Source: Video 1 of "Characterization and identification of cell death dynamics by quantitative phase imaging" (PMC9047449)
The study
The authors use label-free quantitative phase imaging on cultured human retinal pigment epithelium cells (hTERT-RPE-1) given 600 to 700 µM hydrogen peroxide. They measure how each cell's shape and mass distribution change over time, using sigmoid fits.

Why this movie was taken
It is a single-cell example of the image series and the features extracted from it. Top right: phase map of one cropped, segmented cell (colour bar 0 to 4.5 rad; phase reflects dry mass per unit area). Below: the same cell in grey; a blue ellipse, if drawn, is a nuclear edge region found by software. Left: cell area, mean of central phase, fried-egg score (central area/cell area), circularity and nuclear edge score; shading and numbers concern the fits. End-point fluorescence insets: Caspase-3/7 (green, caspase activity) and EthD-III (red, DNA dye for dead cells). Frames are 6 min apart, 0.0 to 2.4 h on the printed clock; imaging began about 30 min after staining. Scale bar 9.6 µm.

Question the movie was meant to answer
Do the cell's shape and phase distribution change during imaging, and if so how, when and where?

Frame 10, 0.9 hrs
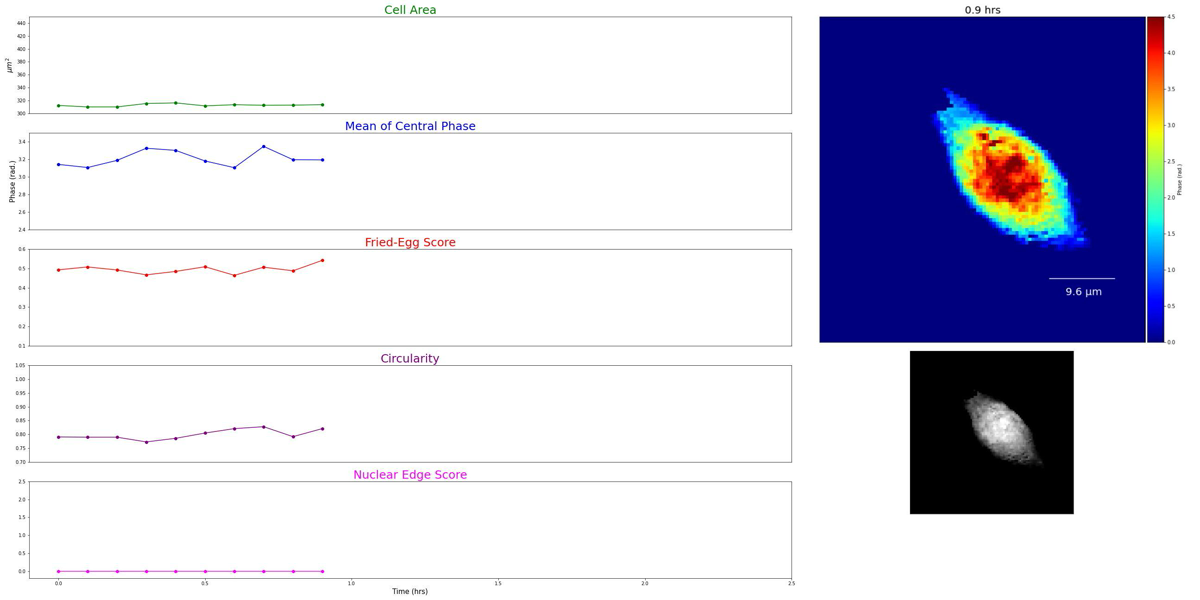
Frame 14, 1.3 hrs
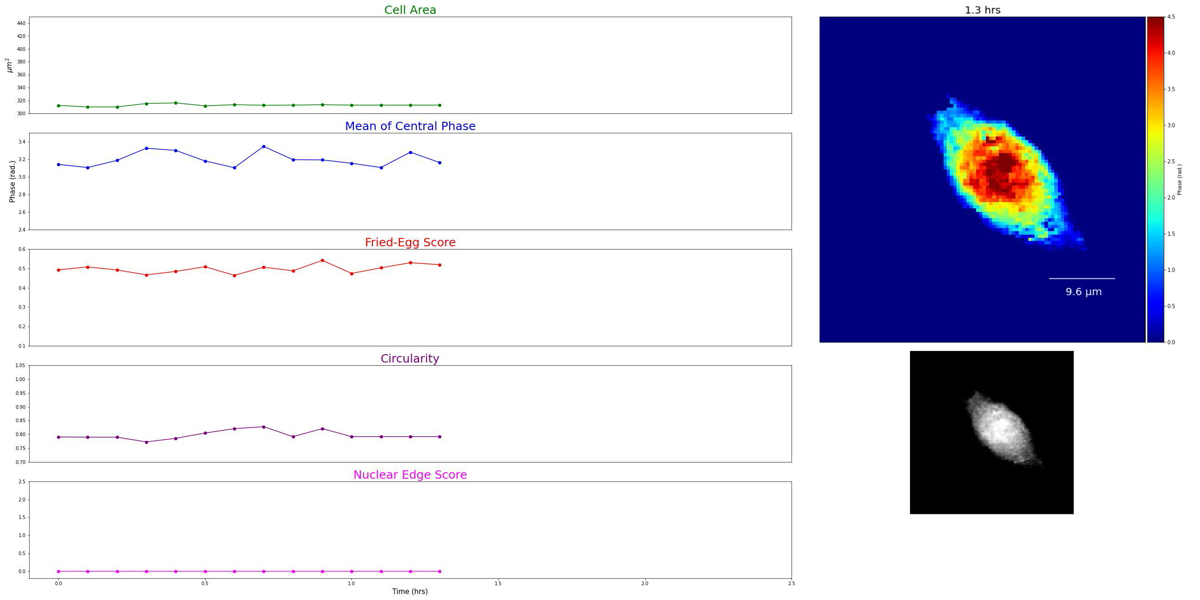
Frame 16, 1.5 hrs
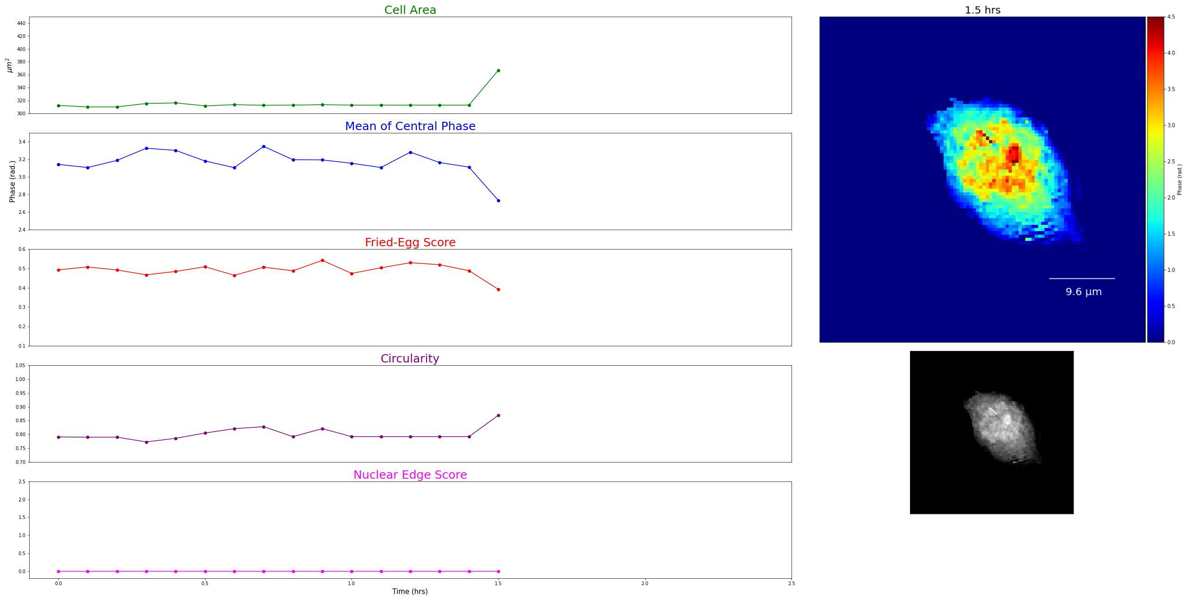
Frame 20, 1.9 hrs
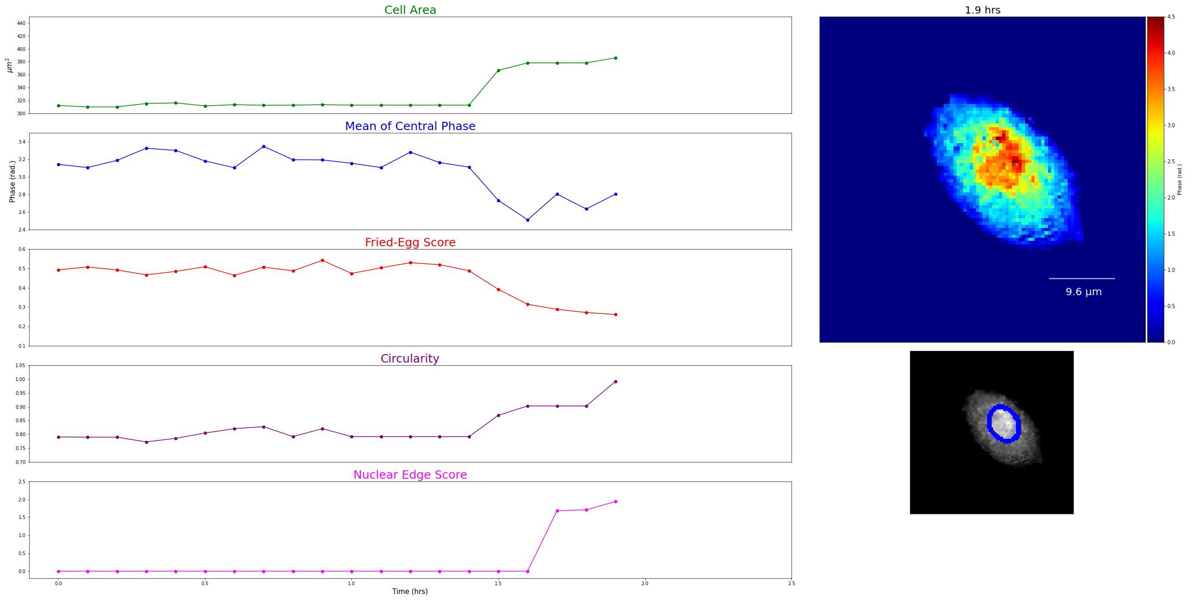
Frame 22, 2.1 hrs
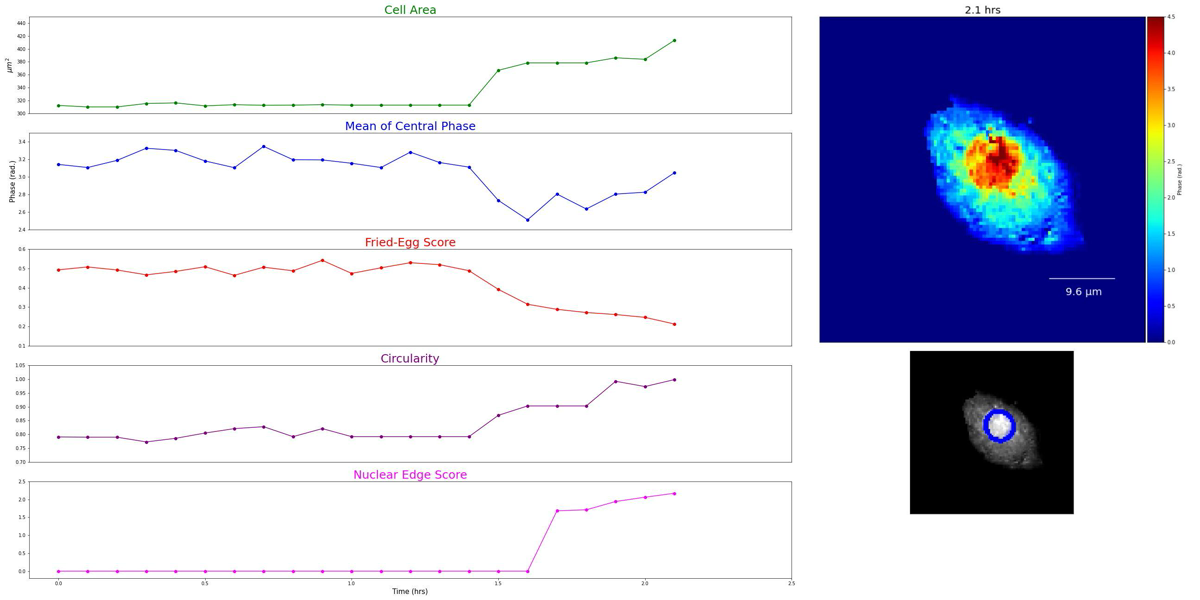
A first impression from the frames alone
The cell goes from no detectable change to collapse of the spindle and core within one six-minute step. Frames: area (about 313 µm²), core phase (about 3.1 rad) and fried-egg score stay within their scatter to 1.4 h. At 1.5 h area is 367 µm², core phase 2.75 rad and fried-egg score about 0.39, and the changes continue at 1.6 h. Area and circularity were probably carried forward between plateau frames, but the phase images also show no slow drift. Inference: damage accumulates without moving mass until a threshold fails, such as ATP-dependent ion pumping, a pore opening or cortex rupture. A gradual oxidant injury need not give so sharp a change of state, and the onset itself is not resolved.

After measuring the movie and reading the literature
Stressed cell looks steady, then suddenly swells
One peroxide-treated cell holds nearly the same width and dense centre for 1.4 hours, then spreads and thins within one or two six-minute frames, a change the source paper already plots and that fits the ordinary late swelling of a dying cell; its trigger was not measured.

What cannot be tested comes first: nothing in these movies follows ATP, ions, calcium, lipid damage or dye entry through time, and frames are six minutes apart. The proposed hidden threshold, with pump failure, a pore or cortex rupture as trigger, is therefore untested.

What is seen is one cell. A spindle-shaped retinal epithelial cell, about two hours into peroxide treatment when filming starts, keeps its width (12.6±0.2 µm) and dense core (4.15±0.11 rad) for 1.4 h. In the next frame it is 15.4 µm wide and its core is at 3.24 rad; one frame later the core is at 2.85 rad. I re-outlined the cell from decoded phase, independently of the printed values. The one-frame changes in width, area and core (22.5, 18.3 and 19.6%) exceed the largest in the surviving cell (8.9, 8.2 and 11.6%). The step is real.

The wording needs softening. About half the area gain comes after that frame, the core takes two frames, and a change lasting about ten minutes would fit area and core nearly as well. 'No detectable change' is too strong: the long axis shortens by 5.6% after 1.0 h, but the surviving cell does almost the same, so this does not foretell death. Printed area was probably held constant over frames 9 to 15, which did not create the step.

Integrated phase falls clearly only one frame later (649, 627, 571), so the cell probably swells or flattens first and then leaks. Phase cannot tell swelling from flattening.

A similar but smaller change occurs in the other dying cell, so 2 of 2 dying cells and 0 of 1 surviving cell show it. There the width rises 8.5% and the core falls 21.5% in one frame at 1.0 h, after a smaller shift one frame before. Against my reading, that cell's second collapse and a brief core rise in the surviving cell both fall at 1.5 h. Opposite signs make an instrument event unlikely but do not exclude it.

The paper already plots this step in Fig 4 and reports rates for 206 dying cells. In Fig 7b most area changes are graded and a minority, larger among apoptotic cells, are faster than one frame. Sudden phase drops are also published for neurons and steep late mass loss for prostate lines; pyroptotic macrophages swell about 13 min before rupture, only two frames here. This is a sound, ordinary description with an untested explanation attached.

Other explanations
1) Flattening or cortex release without volume gain: about 15%. For: area +18% with no clear loss of integrated phase in that frame. Against: later mass loss and dye entry suggest membrane failure, but these may follow. Not separable here.
2) Instrument or focus event at 1.5 h: about 5%. For: at the same printed time Video 2 collapses and Video 3 has its largest core rise (+11.6%). Against: opposite signs, no significant correlation of fluctuations before the event (r -0.09 to -0.62, p>0.09, few points), the main change lasts, and Video 2 has its own earlier step at 1.0 h. After the event main and Video 3 mean-phase fluctuations correlate weakly (r 0.66, p=0.054), so some shared noise is possible. Whether the movies share a dish is not known.
3) Outline or plotting artefact for the whole step: about 3%. For: held printed area. Against: the core measure within 3 µm depends little on the outline and falls 8 SD.
4) A gradual death-specific precursor in phase: about 2%. Only a 3-6% shortening, matched in the normal cell.

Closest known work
Nearest: PMC9047449 (source, opened): the same cell and step, with rates in 206 dying cells. Left as new: only the check that width and core do not drift beforehand in this one cell.
PMC3269420 (opened): holographic phase of neurons after glutamate; irreversible phase drop read as failed volume control, in some cells a sudden second drop. Same signal type, resembles Video 2; differs in cell and insult.
PMC6994697 (opened): phase dynamics of apoptotic and lytic death in prostate lines; steep mass loss at rupture, swelling before it. Differs in cells and drugs.
PMC6294780 (opened): pyroptotic macrophages swell about 13 min before sudden rupture. Different trigger, faster imaging.
PMC10657445 (opened): oncosis and NINJ1 in H2O2-induced and secondary necrosis, after metabolic death. No phase imaging.
PMC3877549 (opened): ARPE-19 cells lose about 90-97% of ATP within 3 h of 300-500 µM H2O2 and die by necrosis without caspase-3 activation; the cell here is caspase positive.
PMC3513597 (opened): review of oncosis and TRPM4. No phase imaging.

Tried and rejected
Slow precursor in width or core: none found. Long-axis shortening: present, but also in the normal cell. Shared instrument jump at 1.5 h: opposite signs, not fully excluded. Outline overlap as proof of the step: dropped, since the normal cell reaches 0.82 too. Video 2 as a clearly graded counter-case: corrected; its width also changes mainly in one frame, and only the phase-weighted half-width rises over several (3.36, 3.44, 3.53, 3.80). So sensitivity to a slow widening was tested only on small changes. A check has a wrong scale for Videos 2 and 3 and was not used for them; a check stopped after the main movie.

